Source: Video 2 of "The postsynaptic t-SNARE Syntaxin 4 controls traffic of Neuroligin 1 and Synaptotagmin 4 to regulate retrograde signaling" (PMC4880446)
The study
The authors use dissected third-instar Drosophila larvae to study how the muscle (postsynaptic) cell handles membrane proteins at the neuromuscular junction, including the membrane-fusion protein Syntaxin 4 (Syx4) and the adhesion protein Neuroligin 1 (Nlg1).

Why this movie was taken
To follow Nlg1 in a live synaptic arbor on muscle 4 of a larva carrying the Syx4 null allele Syx4[73]; Video 1 is the matching control. Nlg1 is tagged with photoconvertible Dendra2 and expressed in muscle with 24B-GAL4. Green is unconverted Nlg1-Dendra2; magenta is the red, photoconverted form. After about 20 s, one bouton is hit with a 405 nm laser until about half its green signal is converted. A single confocal plane is imaged continuously in both channels; the methods say for 10 min. One panel, 300 frames; the printed clock runs from 00:00 to 08:58, apparently min:s. Scale bar 2.5 µm.

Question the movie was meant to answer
In a Syx4 mutant, what happens over minutes to the photoconverted and unconverted Nlg1 signal in the targeted bouton and its neighbours?

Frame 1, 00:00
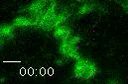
The muscle has gathered Neuroligin 1 around the motor axon's boutons, and the whole pool is still unconverted. Nlg1-Dendra2 outlines a branch of swellings joined by narrower stretches and ending in a rounded terminal bouton, while the muscle between branches is dim. The photoconverted form is limited to scattered specks at noise level, so this is the baseline.

The axon itself carries no label. 24B-GAL4 drives expression in muscle, so the signal should come from postsynaptic membrane, largely the folded subsynaptic reticulum that wraps each bouton. From other work, Nlg1 spans this membrane, binds presynaptic Neurexin and helps organise the synapse. Syntaxin 4 is a plasma-membrane t-SNARE that helps vesicles fuse and deliver cargo. This larva lacks Syx4, yet tagged Nlg1 still accumulates at boutons, so its loss does not abolish localisation, at least under GAL4-driven expression. One frame cannot say whether the amount is reduced, or how much is at the surface rather than in nearby vesicles.

Converting about half of one bouton's Nlg1 will mark resident molecules. Their loss would report departure or bleaching; their appearance in neighbours, lateral exchange. Recovery of unconverted Nlg1 would report arrival, either along the membrane or by vesicle delivery, the step Syx4 might serve.

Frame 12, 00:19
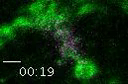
The laser has now split the Nlg1 at one site into two distinguishable populations; the cell did not make this change. For the first 16 s, the muscle's unconverted Nlg1 held a steady pattern, with no bleaching or rearrangement. Then, within about 3 s, the bouton just proximal to the terminal one, two swellings joined by a short neck, lost nearly half of its unconverted signal and gained converted signal. In this family of proteins the light irreversibly cleaves the backbone beside the chromophore [PMC5578180], so the molecules converted here carry a permanent tag.

Most of the terminal bouton and the more distant branches remain unconverted. Converted signal fringes the adjoining proximal bouton, the near edge of the terminal bouton and the dim muscle beside the target. That spread probably reflects mainly the laser's light cone and scatter, though a little rapid membrane diffusion is possible. Later exchange can be judged only against the fringe left once conversion is complete; the fringe itself is not evidence of trafficking. It also says nothing yet about Syx4: the test is how this bouton refills.

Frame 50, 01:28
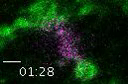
The muscle is holding the marked Nlg1 at this bouton, with no refilling by unconverted protein yet. The laser went on converting until about 00:28; the target then levelled off, and so did the converted signal in its neighbours. A fringe that stops growing when conversion ends was most likely made by stray laser light rather than by Nlg1 moving out, and 00:30 is the fair baseline for exchange.

Over the next minute the converted pool stays at the same level in the target. The bouton just proximal to it and the near edge of the terminal bouton are partly converted, to roughly 60% of the target's converted signal, and neither gains more. A freely diffusing membrane protein could typically spread several micrometres in this time, so much of this Nlg1 is probably restrained by Neurexin or scaffold binding, or by the convoluted subsynaptic membrane.

As the laser fired, unconverted signal rose by several percent even in distant branches. That is too fast and widespread for delivery, and probably reflects scattered violet light waking dark molecules. Since 00:30 the terminal bouton has lost about 6% of its unconverted signal, probably to bleaching. Absent refilling fits impaired delivery without Syx4, but a minute may be too short and the control is needed.

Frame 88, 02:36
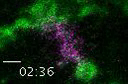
The muscle still shows little visible exchange of Nlg1 at this bouton: just over two minutes after conversion, the marked molecules remain concentrated where they were made, and unconverted protein has not visibly refilled the site. The converted area changes outline between moments, but without a lasting direction, so small tissue movements through the single focal plane and a weak signal explain this better than trafficking.

The terminal bouton remains mostly unconverted, with mixed signal confined to the edge facing the target. Nlg1 therefore is not visibly equilibrating even between adjacent boutons, which strengthens the case for local retention, though slow exchange below the noise is possible.

A small, faint mixed patch beside the target stays in place throughout. It is probably partly converted postsynaptic membrane or a stationary internal compartment, rather than a vesicle in transit.

The missing refill remains compatible with poor delivery without Syx4, but equally with slow normal turnover.

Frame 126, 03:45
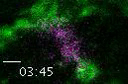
The muscle shows no clear new exchange of Nlg1. More than three minutes after conversion, the marked pool still fills the target bouton at the strength it had at 00:30, and ends at the same two borders, the proximal arbor and the near edge of the terminal bouton. Its texture and outline flicker from moment to moment, but no neighbour gains converted signal. The small patch beside the target varies in brightness but keeps its place.

The unconverted signal behaves differently: since 00:30 it has dimmed by about 15% in the terminal bouton and the distant arbor and by about 10% in the target, so bleaching affects mainly this form.

Conversion changes the tag without removing protein, so the bouton's Nlg1 binding sites presumably remain occupied. Unconverted Nlg1 can then appear only if residents leave and are replaced, or if the muscle adds new protein. The undiminished marked pool suggests that replacement is slow, while the lack of unconverted gain suggests that net addition is also small. Poor vesicle delivery without Syx4 would mainly reduce addition, but only the control can show whether this is abnormal.

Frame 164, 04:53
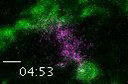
The muscle still shows no visible turnover of Nlg1 at this bouton four and a half minutes after conversion. The marked pool remains between the proximal arbor and the terminal bouton, and its changes in width and texture reverse within seconds. The terminal bouton stays mostly unconverted, with mixed signal only on its target-facing side, so marked Nlg1 is not visibly accumulating next door.

The more distant arbor's unconverted signal looks slightly weaker than at 03:45. Because it never received much conversion, bleaching or a small focus change explains this better than Nlg1 moving into the target, which shows no matching gain.

The longer wait strengthens the case for a slowly exchanging pool, probably held by binding or by the folded subsynaptic membrane. It does not show that delivery has stopped: newly inserted Nlg1 could be sparse, bleached or lost in the noise. Syx4 loss remains a possible cause of the missing refill, pending the control.

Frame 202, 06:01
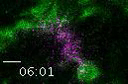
The muscle again shows no clear turnover of Nlg1, now five and a half minutes after conversion. The marked pool still spans the target bouton between the proximal arbor and the terminal bouton, at its starting strength. The mixed signal on the terminal bouton's near side brightens and fades without advancing across it, and a trace of unconverted signal at that junction at 06:01 is no larger than the flicker between moments.

The small patch beside the target keeps its place. It looks fainter at 06:01 than at 04:53, but averaged over neighbouring moments its dimming is slight, so nothing here requires export of marked protein.

The target still shows unconverted Nlg1, roughly a third of its original signal just after conversion. That remainder has since dimmed by about a fifth, much like the unconverted protein in untouched boutons. Arriving protein should have made the target hold up better than its neighbours, and it does so barely if at all, so little has come in. The movie therefore supports slow exchange, but cannot by itself tie it to Syx4 loss.

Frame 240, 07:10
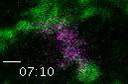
The muscle still holds the marked Nlg1 at the target bouton, more than six and a half minutes after conversion, with no sustained refilling by unconverted protein. At 07:10 the marked pool looks split into two clumps with a weaker, mixed stretch between them. These match the two swellings and narrow neck that unconverted Nlg1 outlined before the laser fired, so they follow the shape of the bouton and its postsynaptic membrane rather than new sorting of Nlg1 into domains. The strong contrast at this moment is noise, since the neck is filled in again seconds before and after. Mixed signal at the proximal bouton and on the near side of the terminal bouton fluctuates without advancing.

The small patch beside the target is still in the same place relative to the bouton, which fits a structure attached to the arbor.

Neighbouring boutons still hold plentiful unconverted Nlg1 within a few micrometres, yet little of it reaches the target. Their Nlg1 may be just as tightly held, so this does not show a mobile supply waiting to be delivered. Whether losing Syx4 slows exchange here still depends on the control.

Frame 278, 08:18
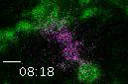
The muscle is still keeping its marked Nlg1 at the target, almost eight minutes after conversion, and unconverted protein has not visibly refilled the site. Brief unconverted specks within the marked pool do not last. The terminal bouton stays mostly unconverted; the mixed signal on its near side flickers from moment to moment, but its average level is the same as at 07:10, so marked Nlg1 is neither steadily entering nor leaving. The patch beside the target flickers but remains beside it.

The marked pool narrows near its middle at 07:33 and again at 08:18. This is the neck between the bouton's two swellings, and it lies in the same place as before conversion. The marked Nlg1 has therefore kept the bouton's own outline throughout, as expected if it is held in the postsynaptic membrane rather than spreading along the muscle surface. Slow exchange remains the firm reading; Syx4's part in it still needs the control.

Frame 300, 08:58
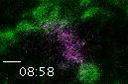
The muscle ends the recording with its marked Nlg1 still at the target, about eight and a half minutes after conversion and within a few percent of its starting signal. The pool stops at the same two borders, and neither neighbour has gained marked protein. The small patch has moved together with the arbor by about 0.6 µm since the start, a drift of the whole preparation rather than transport.

Unconverted Nlg1 has dimmed by about a fifth in the target and by up to a third elsewhere. Allowing for that bleaching, any refilling of the target is at most a few percent of what it first held. In the terminal bouton the unconverted signal forms a rim around a slightly darker centre, as expected of muscle membrane wrapped around an unlabelled axon terminal.

In this Syx4 mutant, then, Nlg1 is stable over minutes. The matching control recording is similarly static, so slow turnover is probably normal and does not by itself show a delivery defect. Syx4 could instead act over the hours or days of synapse growth, a guess that this movie cannot test.

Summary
The muscle concentrates Neuroligin 1 in the membrane around the motor axon's boutons, probably through Neurexin and scaffold binding and the folded subsynaptic reticulum. In this Syx4 null larva, tagged Nlg1 still outlines the boutons at 00:00, so Syx4 is not essential for that accumulation under GAL4-driven expression.

Between about 00:16 and 00:28 the laser converted Nlg1 in the two-lobed bouton just proximal to the terminal one, and partly converted the facing edges of its neighbours. From then to 08:58 the marked pool kept its signal to within a few percent and kept the bouton's outline. The neighbours gained no marked protein. Unconverted signal dimmed by about a fifth in the target and by 14 to 32% elsewhere, most simply by bleaching; after allowing for this, refilling of the target was at most a few percent of its original content.

Nlg1 therefore exchanges slowly over minutes. Tight retention, little delivery, or both could produce this. In rat hippocampal neurons, neuroligin-1 at synapses likewise turns over on the scale of an hour, through long-lived scaffold bonds as well as Neurexin [PMC9083120].

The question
In this Syx4 mutant, converted Nlg1 remains in the targeted bouton, unconverted Nlg1 shows no sustained recovery there, and the terminal neighbour stays mainly unconverted. The frames at 01:28, 04:53, 07:10 and 08:58 show this, against 00:30 as the starting point and 00:00 as the pre-conversion pattern.

The movie answers the question for large, minute-scale exchange: there is none. The control in Video 1 is also static, with no visible spread or refilling, so the missing refill is not a sign of Syx4 loss. Subtle differences are not resolved: there is one larva of each genotype, a single drifting plane and an uncalibrated display. Nor does the movie test slower delivery over hours or days.

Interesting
1. The small Nlg1 patch beside the target exists before conversion and drifts with the arbor, both by about 0.6 µm. It may be attached postsynaptic membrane or an anchored compartment. I am confident of the shared drift, unsure of identity. Co-label Dlg, HRP and endosomes, and image in z.

2. Adjacent boutons keep distinct Nlg1 mixtures, and the profile of marked Nlg1 along the branch barely changes in over eight minutes. Binding or membrane folds may limit lateral exchange. I am confident of the persistence, unsure of the mechanism. Repeat with Nlg1 lacking its Neurexin-binding or cytoplasmic region, and with disrupted subsynaptic reticulum.

3. When the laser fires, unconverted signal rises by roughly 5 to 8% in branches far from the target, and by a similar amount in the control. This is probably scattered violet light reactivating dark Dendra2 rather than Nlg1 arriving, so it could mimic delivery in a recovery experiment. I am fairly sure of the rise, less sure of the cause. Give the same pulse to fixed tissue, where nothing can be delivered.

4. The control's marked pool fades by roughly a fifth to a quarter while the mutant's does not. Its partly converted neighbour fades in step, so focus drift or bleaching is likelier than faster departure with Syx4 present; my confidence is low. Repeat in several larvae with z-stacks.

